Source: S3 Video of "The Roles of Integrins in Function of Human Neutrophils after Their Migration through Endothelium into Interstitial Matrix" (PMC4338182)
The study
The authors grow human umbilical vein endothelial cells as a monolayer on a collagen type I gel, treat them with tumour necrosis factor (TNF), add neutrophils freshly isolated from human blood, and examine the behaviour and function of the neutrophils that cross the endothelium into the gel.

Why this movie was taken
It is part of the description of the neutrophils at late times in the gel. The endothelial cells had been treated with 100 U/ml TNF for 4 h; neutrophils were given 10 min to adhere, non-adherent cells were washed off, and images were recorded 48 h later at 37°C. No blocking antibody is mentioned. Phase contrast, single panel, no fluorescent marker, one field in a central region of the gel. Cells above or below the focal plane appear out of focus. The caption says one image per minute for 10 min, but the file has 61 frames, so the frame interval is unsure. No clock or scale bar is seen in the first and last frames.

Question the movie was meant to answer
What do neutrophils in the gel do 48 h after being added: do they move or stay in place, how many, and how fast?

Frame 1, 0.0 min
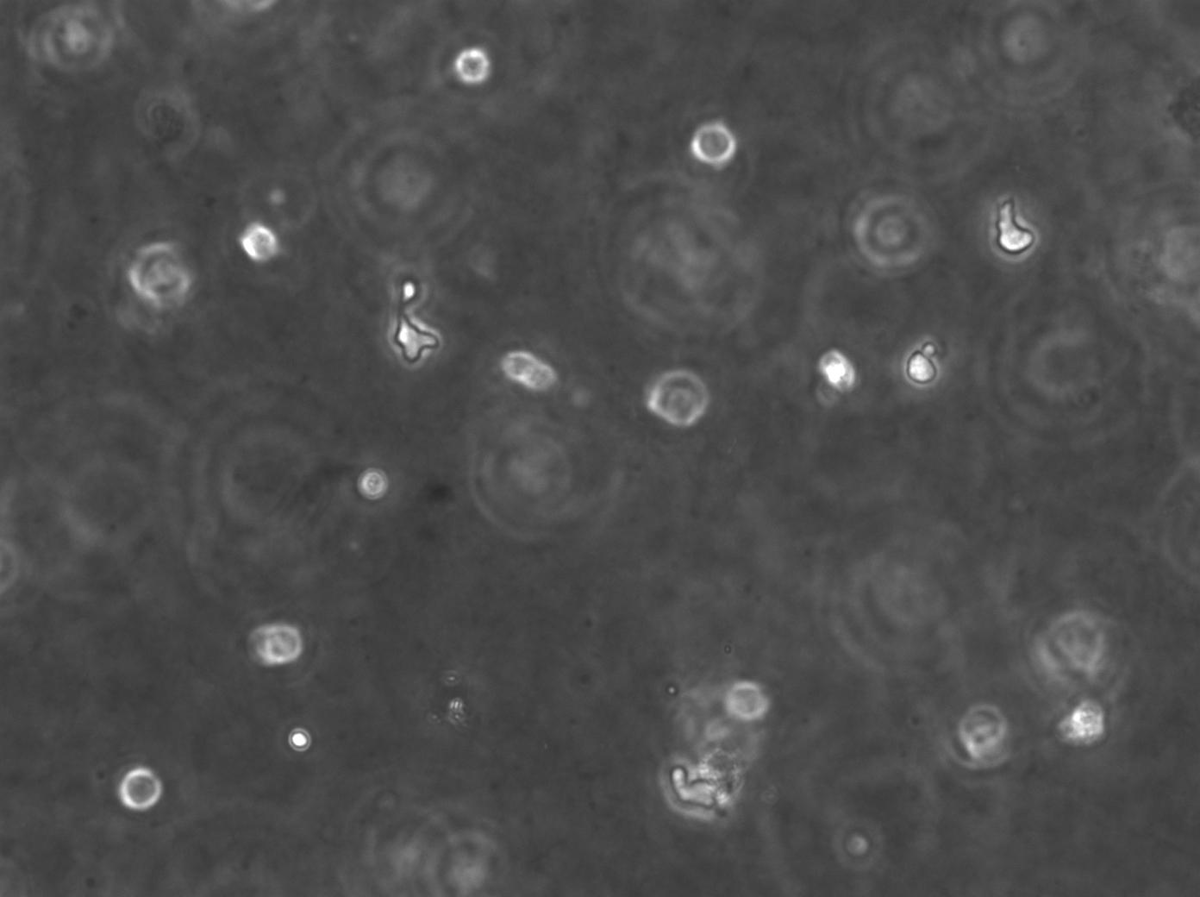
Human neutrophils, having crossed a TNF-activated endothelial monolayer, now sit in the collagen I gel beneath it. TNF makes endothelium display selectins, ICAM-1/VCAM-1 and chemokines that capture flowing or settling neutrophils and trigger their β2 integrins, so that they squeeze through. Inside a fibrous matrix, neutrophils generally crawl by pushing out an actin-rich front and contracting the rear with myosin, often with little need for integrin grip. Isolated neutrophils usually enter apoptosis within about a day, though signals from endothelium and matrix can delay this; the experiment asks whether cells 48 h on still migrate, and how fast.

The population is mixed. A few cells hold irregular, polarised shapes: one has a lobed body joined by a thin strand to a small bright knob, probably a body and a tail or a process threaded through a collagen gap, and another tapers to one end. These are the likeliest movers. Many others are round and smooth, either resting or dying, which shape alone cannot settle. A granular clump lower in the gel may be dying cells, or one cell engulfing another. Blurred ringed cells lie at other depths, so neutrophils are spread through the gel's thickness. Movement itself cannot be judged yet.

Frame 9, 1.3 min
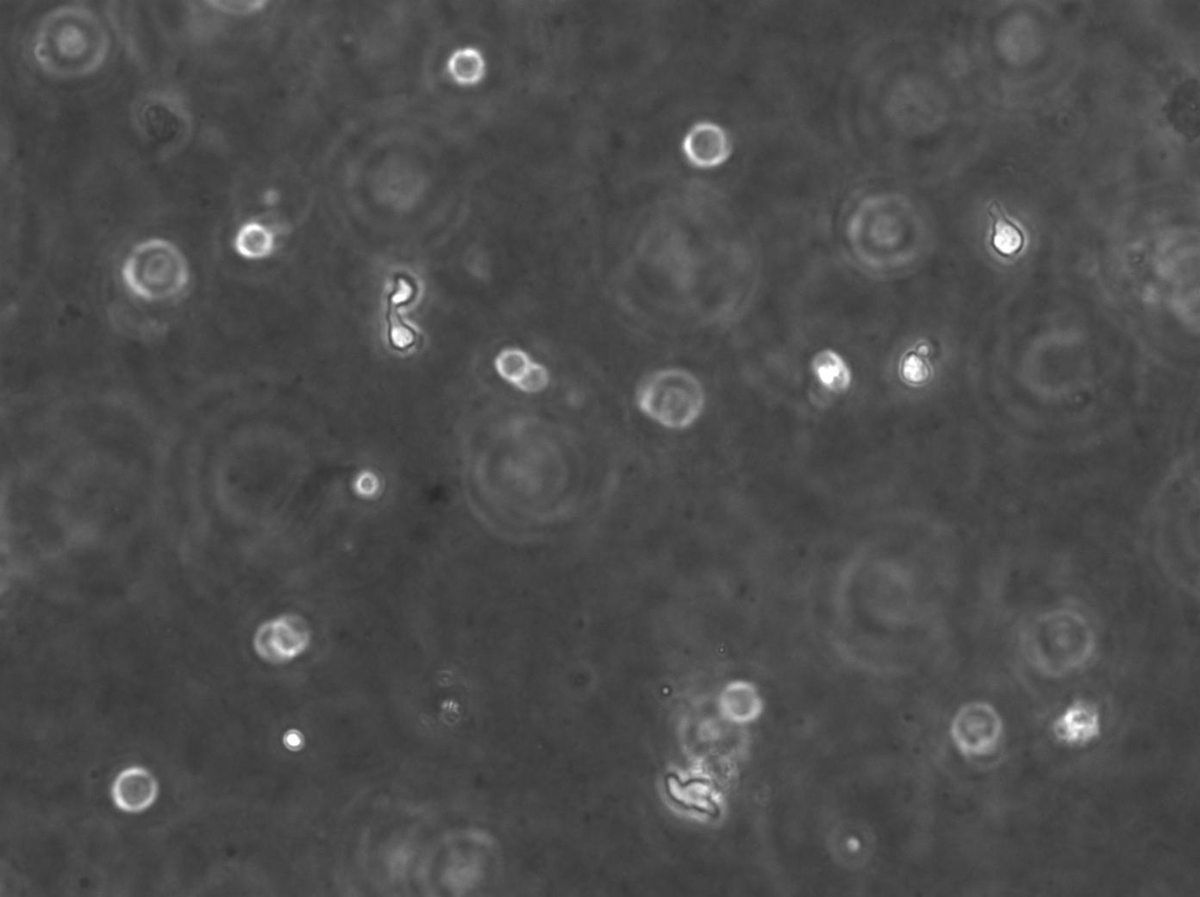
At least a few neutrophils are alive and actively remodelling their cortex 48 h on, but there is little net travel yet. In the strand-linked cell, the body draws in its side lobes within about half a minute and rounds up, while the knob beyond the strand swells into a crescent. Cytoplasm is probably being squeezed by actomyosin through a narrow collagen gap into the far end, so the knob now looks more like a leading process than a tail.

The tapered cell on the other side of the field empties its process into a rounded body, leaving a thin tail: a retracted protrusion or a trailing uropod. A cell in the lower gel rounds up, then becomes bilobed, shifting by only a fraction of its diameter. In the clump, one cell refolds into an elongated shape, so the clump is not simply dying material.

Most round cells keep their shape and share one small displacement, which is field drift, not migration.

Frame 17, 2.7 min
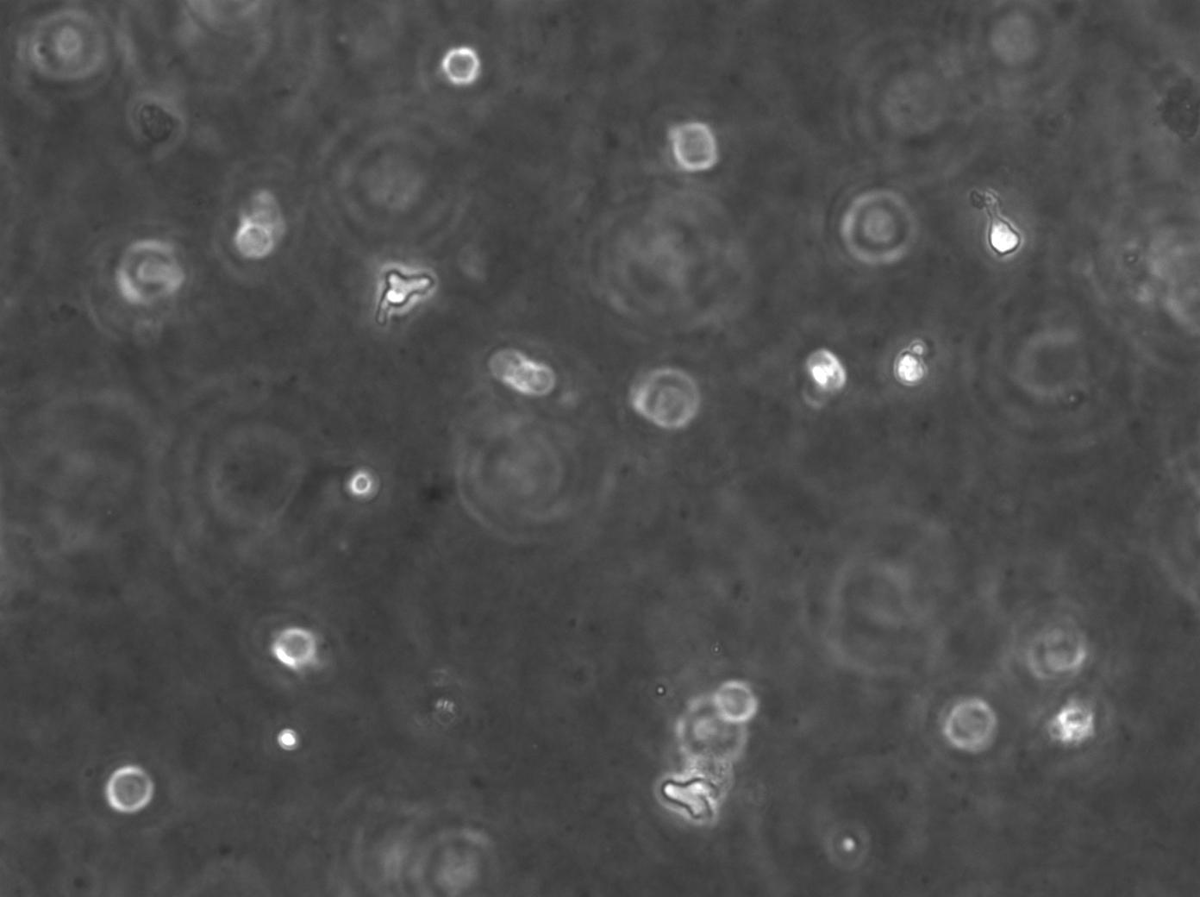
The strand-linked neutrophil now moves its bulk through the constriction. The lower body empties within about half a minute into the former knob, leaving a thin tail, which supports reading the knob as the front. The cell then slows its advance and pushes a new arm sideways, so its mass has shifted by roughly two-thirds of a cell diameter. Rear actomyosin contraction probably drives the rapid emptying, and actin polymerisation the slower branching as the cell probes for another gap.

The tapered neutrophil regrows a fine process with a frilled tip while its body stays put, so its thin extension is better read as a probing protrusion than a trailing uropod. In the clump, the elongated cell becomes Y-shaped.

Some rounded cells were resting, not dead: one near the top turns angular, another pushes out a broad lobe, and the lower bilobed cell becomes compact again after shifting about half a diameter, so it has made a short step rather than only changing shape. Many others stay inert. In most active cells shape change still outpaces travel.

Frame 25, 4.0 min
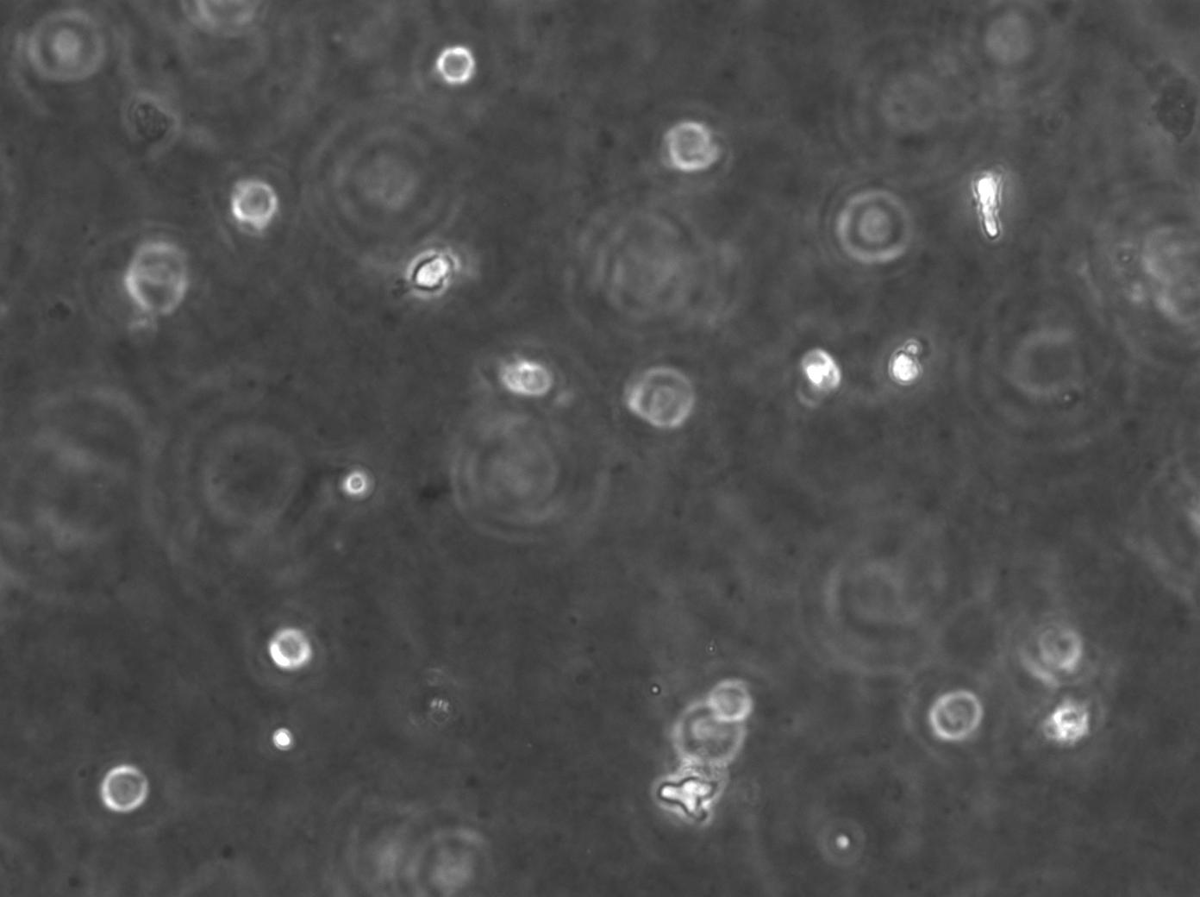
At least two neutrophils now migrate, so the earlier view that shape change outpaces travel no longer holds for them. The strand-linked cell commits to its side arm: it straightens along that arm, shortens its tail and gathers into a compact body almost one cell diameter further on, leaving only a faint remnant behind. The tapered cell pours its bulk into its process, passing through a dumbbell shape until the former body is a narrow tail, which confirms that the process was leading. Both fit a cycle of probing, then rear contraction, probably with the nucleus squeezed through a collagen gap.

The cell nearby that had pushed out a broad lobe flows into it, advancing about half a diameter. Activity is not always travel: the lower, formerly bilobed cell spreads and re-compacts in place, and the Y-shaped cell in the clump reworks its arms without leaving. Two bright cells with small attached blebs stay inert, possibly apoptotic. If the labelled times hold, the movers cover roughly 7 µm/min, assuming a 10 µm cell.

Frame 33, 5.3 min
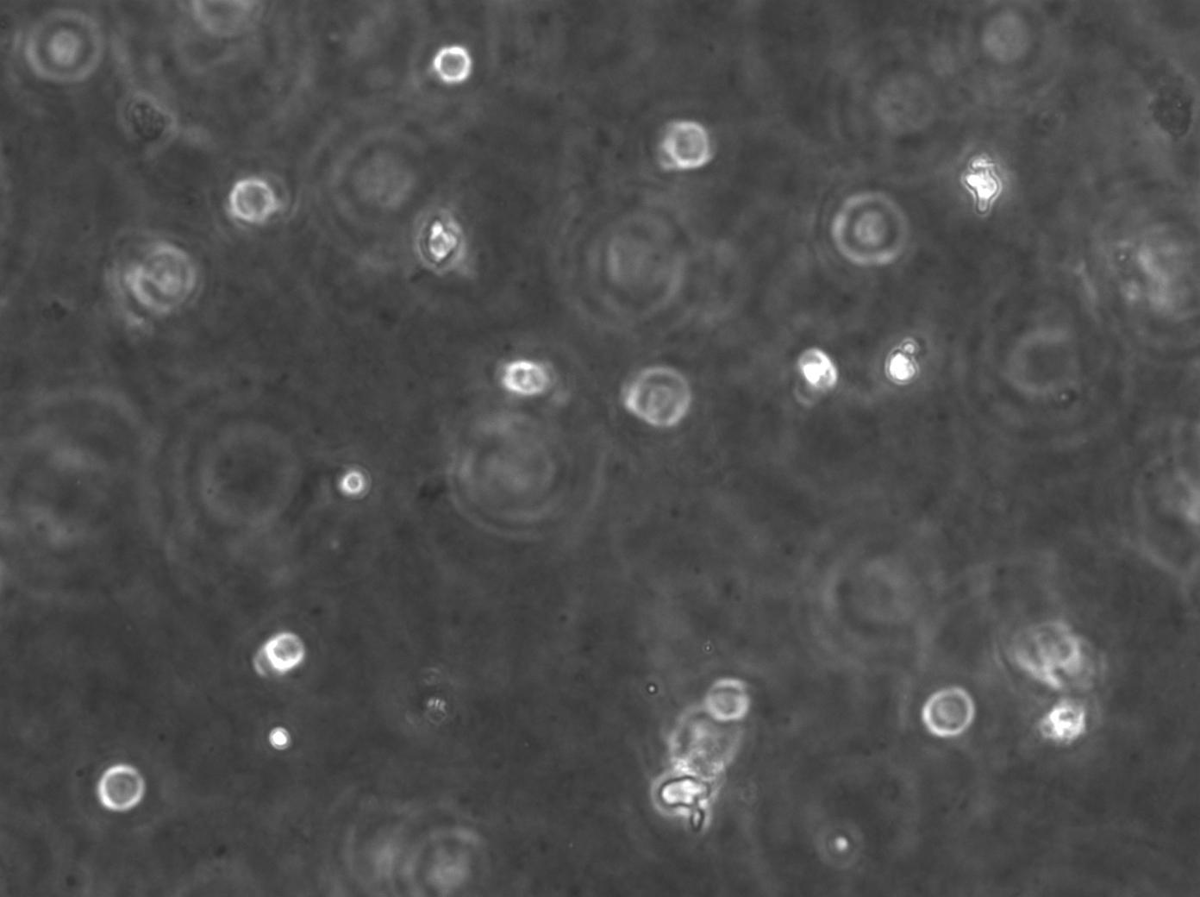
The migrating neutrophils repeat the probe-then-contract cycle, but out of step with each other. The strand-linked cell holds still briefly, then sends a new lobe out beside its body and pours its mass into it through an elongated, pinched shape. It finishes compact with a thin tail behind, roughly three-quarters of a diameter further on. Its path now bends, as if it is choosing among matrix gaps, though a chemical cue cannot be excluded.

The tapered cell draws in its tail while its front barely advances, then pushes out short lobes in several directions. Rear contraction probably completed the last step and actin is now driving a new search.

Roundness does not mean the cell is stationary: a cell in the lower gel, by now a smooth ring, has crept about two-thirds of a diameter since the record began, in steps too small to stand out, while the bright cell near it has not moved. The out-of-focus cell beside that bright cell spreads into broad folds. In the clump, the Y-shaped cell merges its arms into a rounder body with one thin process, while its larger neighbour loses its smooth outline. The formerly bilobed cell bulges again, with little travel. The two blebbed cells stay inert, consistent with apoptosis but not proof of it.

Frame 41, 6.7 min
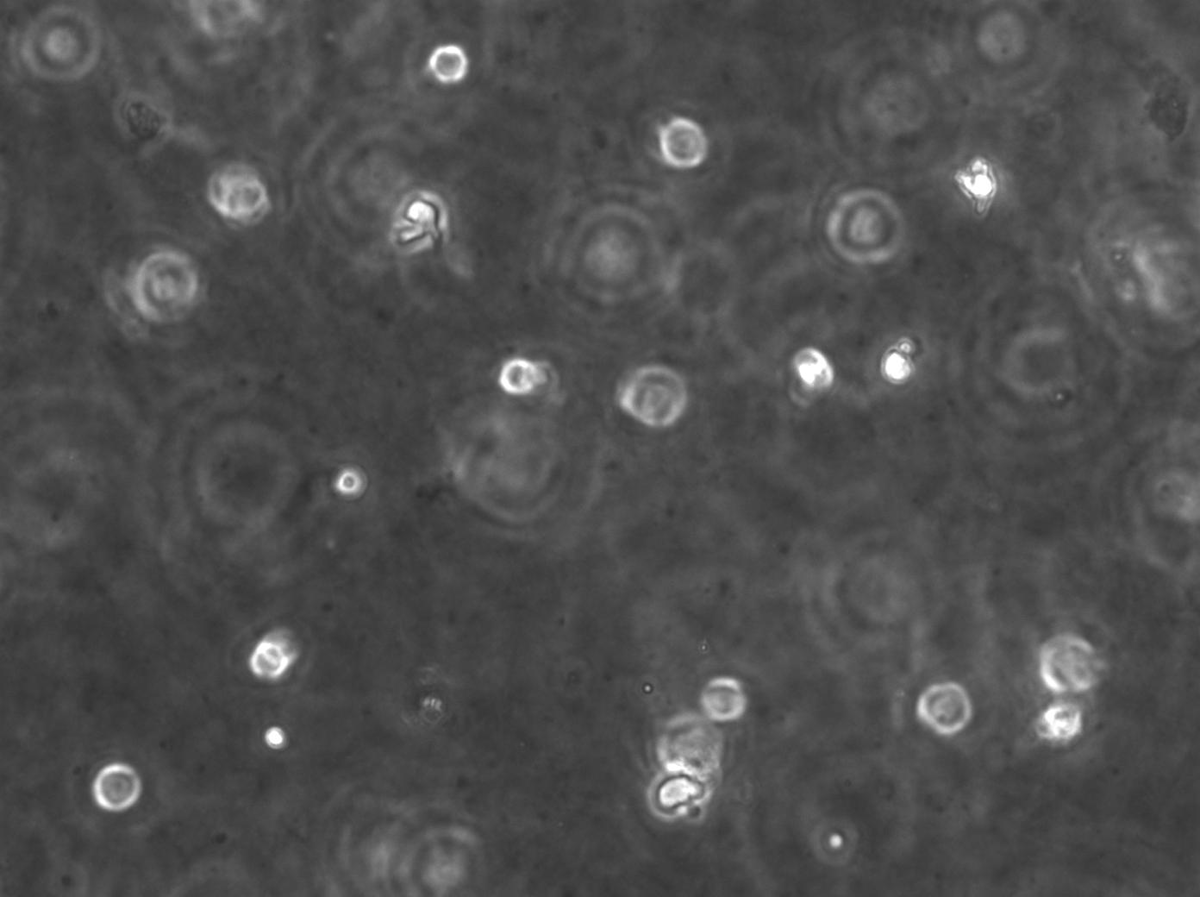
The strand-linked neutrophil advances and then stalls as its front splits. It stays in place for about half a minute, stretches into a narrow, pinched body, then within about half a minute shifts its mass into a new front and broadens into several finger-like lobes, trailing a faint tail. It gains about three-quarters of a diameter, as much as in the previous step, nearly all of it in that short burst. Competing actin-driven protrusions probably now divide its front among several collagen gaps. The tapered cell reworks its short lobes without net travel, still searching.

Migration is not confined to the focal plane: a blurred neutrophil deeper or shallower in the gel glides by roughly half a diameter, well beyond the field drift, so counting only sharp cells would miss movers. The cell that had poured into its broad lobe at 4.0 min and rounded up roughens its outline again and creeps about a quarter of a diameter.

The broadly folded cell also moves rather than merely contracting: a rounded lobe fills on the side toward its bright neighbour while the folded body empties into it, and the cell ends about half a diameter further on, against that neighbour. In the clump the Y-shaped cell withdraws its thin process while the larger cell becomes rounder against it. The two blebbed cells remain inert.

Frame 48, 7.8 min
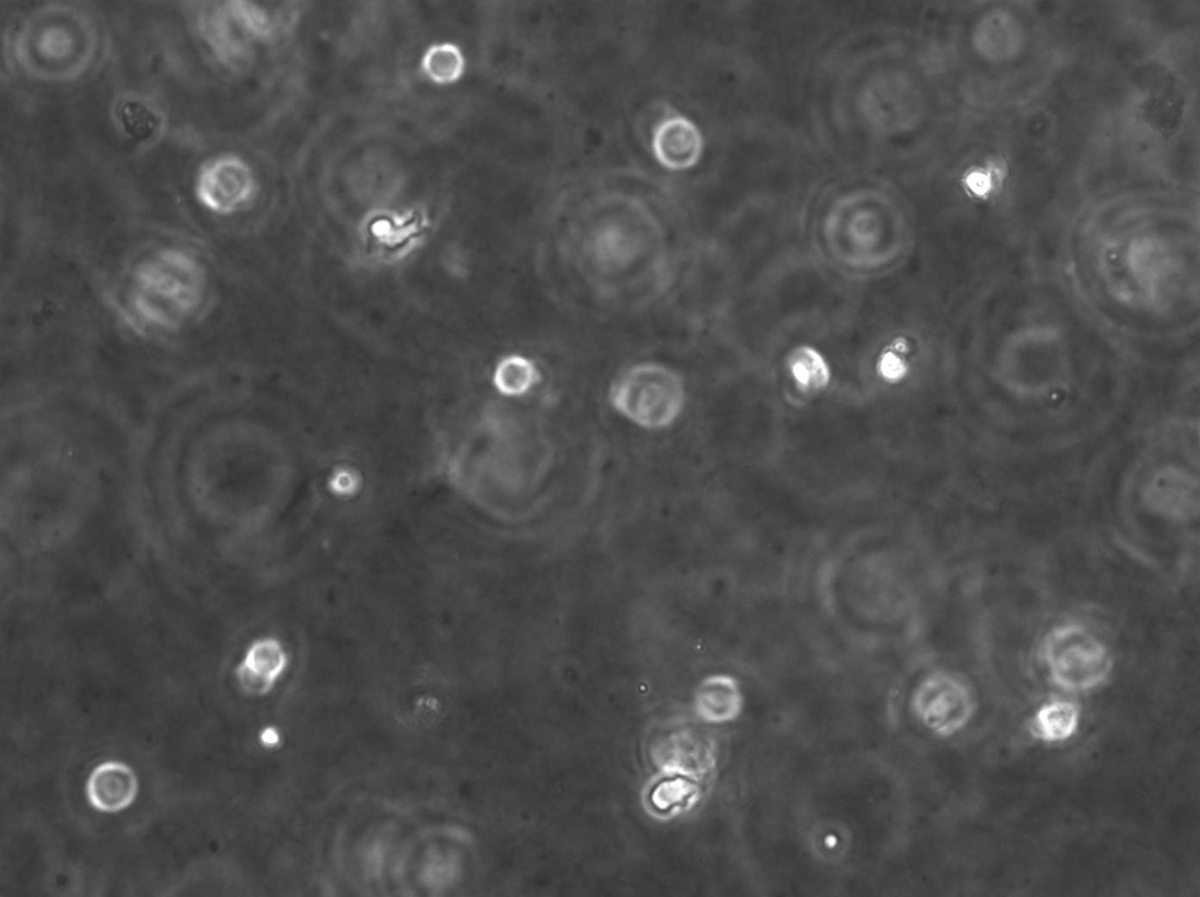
The strand-linked neutrophil resolves the competition among its protrusions and resumes its advance. After about half a minute with little travel, it unhooks into a branched body with several arms, and within about half a minute its phase-bright mass shifts from a rear arm into a forward one. The cell ends with a compact, bright front and wrinkled, narrowing lobes behind, about half a diameter further on after drift. One protrusion probably wins the flow of cytoplasm, and perhaps the nucleus, while actomyosin collapses the rest. A faint patch stays behind, either an out-of-focus tail or shed material.

The tapered cell withdraws its lobes, rounds up, then extends a new one, so it is still searching without clear travel. The formerly bilobed cell again pushes out a broad lobe in place. The folded cell near the centre retracts into a nearly smooth sphere, so an active cell can become round; in the lower gel the opposite happens, as the slowly creeping round cell becomes wrinkled. Round and irregular shapes are therefore states that cells pass between, not fixed classes. In the clump, the lower cell tightens its outline.

The cell that moved into its broad lobe at 4.0 min spreads, blurs and creeps about another third of a diameter, probably partly in depth. The blebbed pair remains inert.

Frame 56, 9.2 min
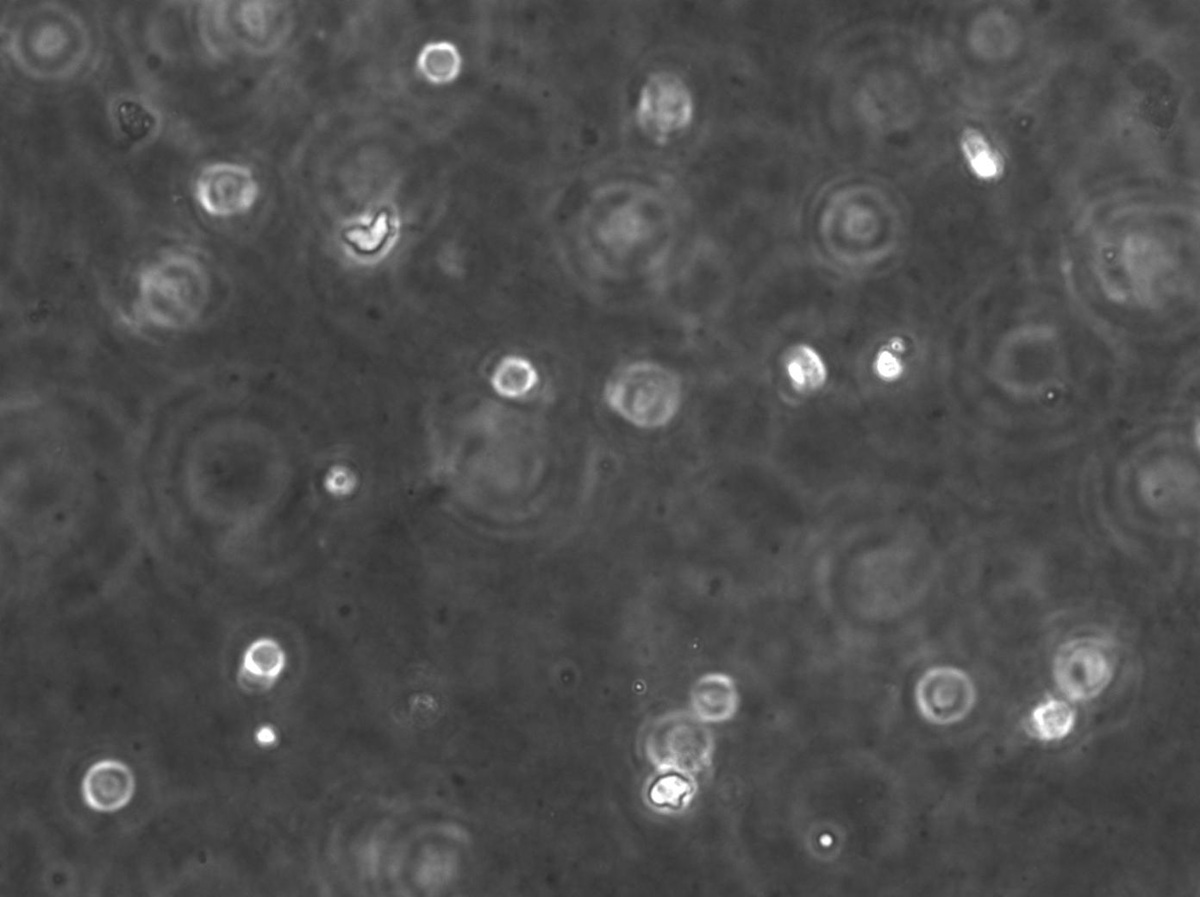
A rounded neutrophil switches to migration, which strengthens the case that roundness here can be reversible rest. It is the cell near the upper edge, above the centre of the gel, which turned angular at 2.7 min and later smoothed into a sphere, so it was quiet rather than inert. It raises a small cap, folds into lobes within about a quarter of a minute and flows toward the cap, ending roughly four-fifths of a diameter away after drift and trailing a short tail. Its smooth rim is lost as it goes, probably because the cortex weakens on one side and rear contraction drives cytoplasm into the protrusion; slight blurring suggests some movement in depth too.

The tapered cell ends its search: one lobe fills as the old body empties, and the cell advances over half a diameter, then elongates along a new axis. The strand-linked cell first draws in its rear lobes, then branches again, gaining somewhat less.

Meanwhile, the wrinkled cell in the lower gel becomes a smooth sphere again, and the formerly bilobed cell draws its lobe partly back, so cells alternate between the two states asynchronously. The formerly folded cell creeps on past its bright, motionless neighbour. The blebbed pair stays inert.

